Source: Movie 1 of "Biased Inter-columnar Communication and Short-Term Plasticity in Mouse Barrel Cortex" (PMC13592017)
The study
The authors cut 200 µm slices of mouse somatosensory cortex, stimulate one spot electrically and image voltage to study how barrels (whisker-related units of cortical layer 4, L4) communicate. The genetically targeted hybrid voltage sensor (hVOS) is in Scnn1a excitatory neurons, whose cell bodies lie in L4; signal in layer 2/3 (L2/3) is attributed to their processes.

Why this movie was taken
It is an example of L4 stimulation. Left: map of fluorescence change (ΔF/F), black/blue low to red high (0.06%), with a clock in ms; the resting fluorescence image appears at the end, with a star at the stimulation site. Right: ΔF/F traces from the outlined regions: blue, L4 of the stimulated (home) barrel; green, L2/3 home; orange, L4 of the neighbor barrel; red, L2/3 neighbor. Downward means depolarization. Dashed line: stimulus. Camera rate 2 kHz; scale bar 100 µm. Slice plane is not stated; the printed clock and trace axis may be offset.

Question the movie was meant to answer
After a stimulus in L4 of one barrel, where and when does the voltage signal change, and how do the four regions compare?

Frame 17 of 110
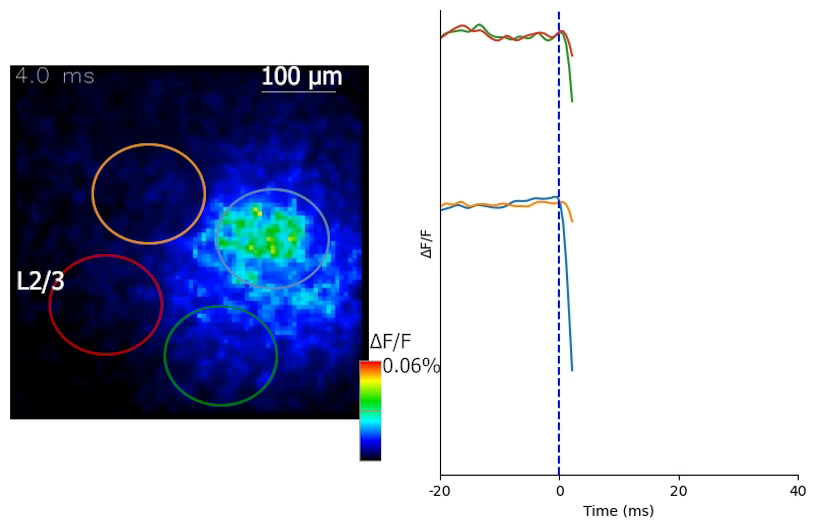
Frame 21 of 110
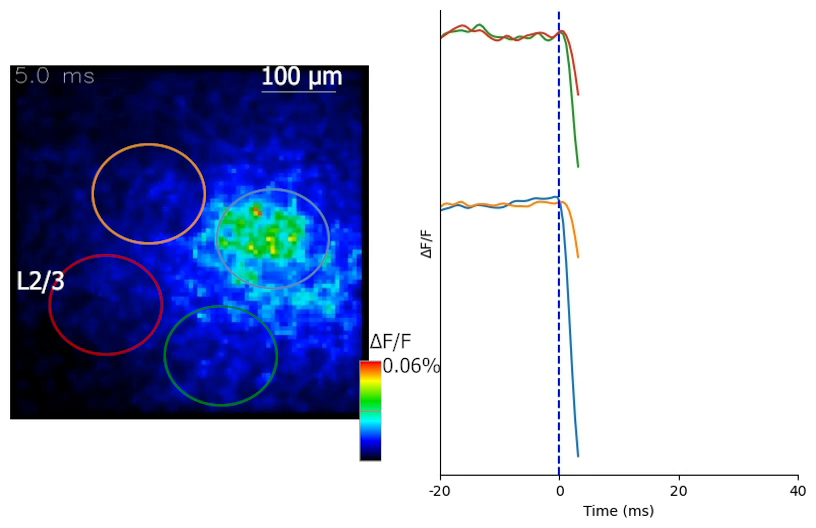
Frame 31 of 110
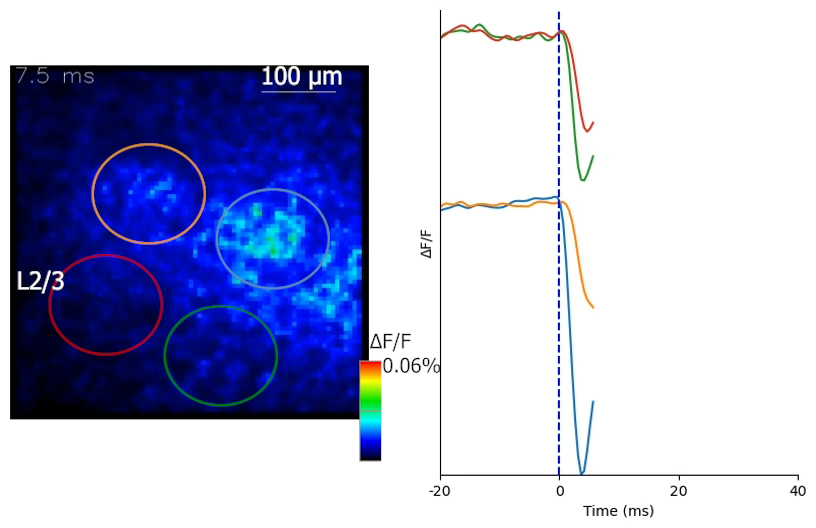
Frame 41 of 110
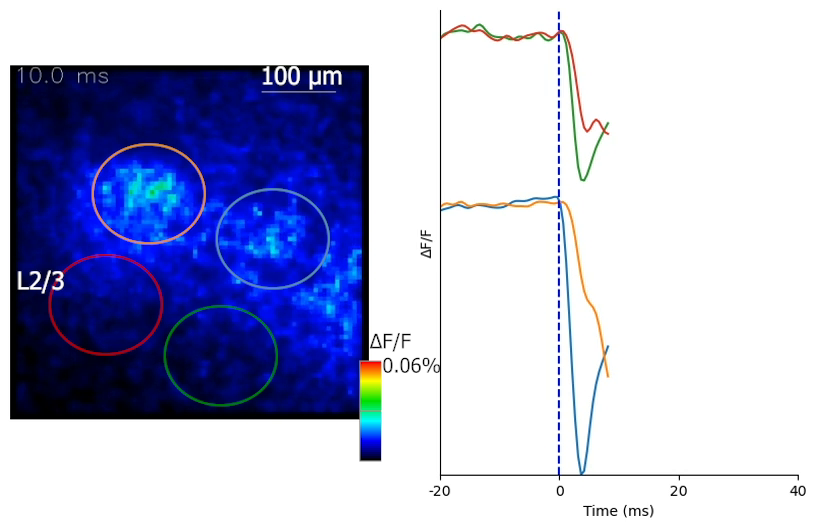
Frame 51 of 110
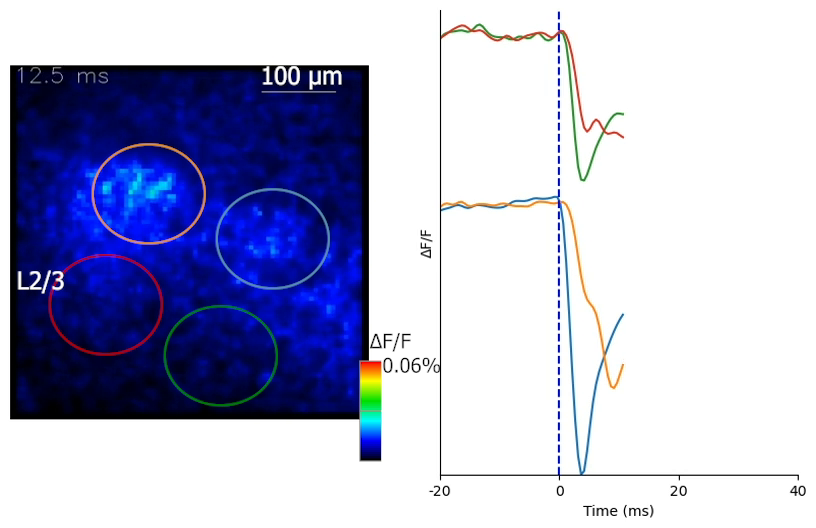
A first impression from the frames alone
Neighbor L4 responds in two phases; the late phase is larger and overtakes the shocked barrel. Frames show neighbor L4 depolarizing from about 2 ms, slowing to a shoulder at 5 to 6 ms, then steepening, crossing home L4 near 7.5 ms and peaking near 9 ms while home L4 repolarizes. Scattered light or passive spread from home cannot grow as its source decays. Known dense recurrent excitation within a barrel makes a local regenerative response plausible: weak lateral input would bring neighbor cells to threshold, and the barrel would then amplify it. This would make a barrel a unit with its own ignition threshold. Alternatives are a late volley by a slower or longer route, or rebound from inhibition.

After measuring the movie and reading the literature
Neighboring barrel answers in two steps
In one slice of mouse cortex, shocking one whisker barrel made the barrel next to it depolarize in two steps: an early signal shared with some tissue around it, then about 4 ms later a rise largely confined to that barrel, whose cause was not tested.

What cannot be tested comes first: there is one movie of L4 stimulation, one neighbor barrel and one trial average, with no drug, current series or single trials. The two-step response is therefore 1 of 1, and its cause is unknown.

Within that record it is real. Neighbor L4 depolarizes, slows to a shoulder at about 5 ms, steepens again, crosses the falling home trace near 7.6 ms and peaks at 9 ms. The slope runs 36.8, 9.4, 34.6 px/ms against baseline noise of 1.4. The maps, from the same recording, agree. The second step ends higher but adds less than the first (about 80 versus 103 px).

The maps show that the two steps differ in space. At 3.6 ms, 4 of 7 regions at the same distance from home, all on the L2/3 side, are as bright as the neighbor barrel or brighter; the 3 on the opposite side are dimmer. By 4.8 ms the barrel exceeds all 7. From then to 8.3 ms the barrel gains 0.115 while the others change by -0.050 to 0.006. The late step is thus largely confined to the barrel. The early one is shared with neighbor L2/3 in time and size, but it is not uniform: the barrel core is about twice its upper flank, and the shoulder survives subtraction of that flank.

My reading, at about 60%, is an early signal from processes, early synaptic input and some scattered light, followed by neighbor L4's own delayed synaptic response. After background subtraction, which depends on the region chosen, the half-time is near 5.7 ms, close to the 6.2 ms the authors assign to a relay through L2/3. Against a mainly non-synaptic early step, NBQX removed most of the neighbor response in the paper's example.

Ignition by recurrent excitation fits the confinement of the late step and the barrages seen in GABAzine. Smooth current-response fits in 12 of 14 neighbor barrels lean against all-or-none behavior. A later volley without amplification explains the trace equally well. A brief inhibitory notch and trial averaging also remain. Movie 2, with L2/3 stimulation, cannot decide.

The paper plots this trace but describes L4-stimulation responses as not biphasic, and keeps biphasic responses for L2/3 stimulation. Only Extended Data Fig. 7-1 could be viewed; the main figures were refused and may show the same shoulder. What is left is a new case of a known kind: early and delayed components in one response. The decisive test is to separate both steps with NBQX and graded current, in single trials.

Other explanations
Probabilities overlap; some can act together.
1. Threshold ignition by recurrent excitation (first reader), about 15%. For: late rise confined to the barrel and growing while home falls; 5 uM GABAzine gave barrages of 200 ms or more at 50 uA. Against: neighbor peak versus current fitted smooth sigmoids in 12 of 14 barrels, though averaged peaks cannot exclude a step. Needed tests (single trials, current series, NBQX and NMDA block by phase, whole-cell) cannot be run here.
2. A later volley by a longer route (disynaptic L2/3, or L6) without amplification, about 35%. For: latency; the paper could not separate mono- from disynaptic routes; neighbor L2/3 turns up again near 7 ms (slope 9). Against: that upturn is small against this ROI's baseline (SD 4.3 px), and its later crest (10.75 ms) follows the L4 peak, so it may be return signal.
3. Scattered light from home: rejected for the late step (nonnegative fit R2 -0.79); possible in part early, but the neighbor lags home (10% at 2.25 vs 0.75 ms).
4. A short feedforward inhibitory notch within one long excitation, about 15%; true rebound about 5%, with no hyperpolarization seen.
5. Averaging of trials with early and late peaks, about 5-10%; cannot be excluded. Noise: rejected by the slope SD.
6. One wave crossing the ROI: unlikely, since most strips keep their own shoulder.

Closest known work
Nearest opened: the source, PMC13592017. Same: delayed, AMPA-dependent neighbor L4 response; biphasic responses to L2/3 stimulation, attributed to antidromic then synaptic signals. Different: describes L4-stimulation responses as not biphasic. Its preprint PMC12637616 (passages opened) says NBQX removed the second component of a biphasic response (Fig. 4C, D), again with L2/3 stimulation. What is left as new: a two-step neighbor response to L4 stimulation, n = 1, with the second step confined to the barrel. Sato et al. 2008 (PMC6670714) could not be opened; it is known only through the source, as spread to neighbor L4 in bicuculline. PMC3907706 and PMC11175493: keyword searches inside the papers gave no match.

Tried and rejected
Two tracings failed where colors overlap and were replaced. Linear sources of the neighbor trace: home alone and home plus L2/3 home fail; L2/3 neighbor alone gives R2 0.82 but misses the late peak. Subtracting 5-20% of home weakens but does not abolish the early rise. Background choice matters: mean or lower flank and L2/3 neighbor largely remove the shoulder, upper flank does not. Early and late maps inside the ROI correlate weakly (0.32 across blocks), as different sources would give, but noise lowers this too. Standard errors in a check are naive because blocks are not independent. No splice in frames 21-51. My earlier statement that the early input ignores barrel borders was too wide and is withdrawn. Searches 19, 20, 21, 23, 24, 27, 28, 36 and 38 found no other report of this; the open collection is incomplete.

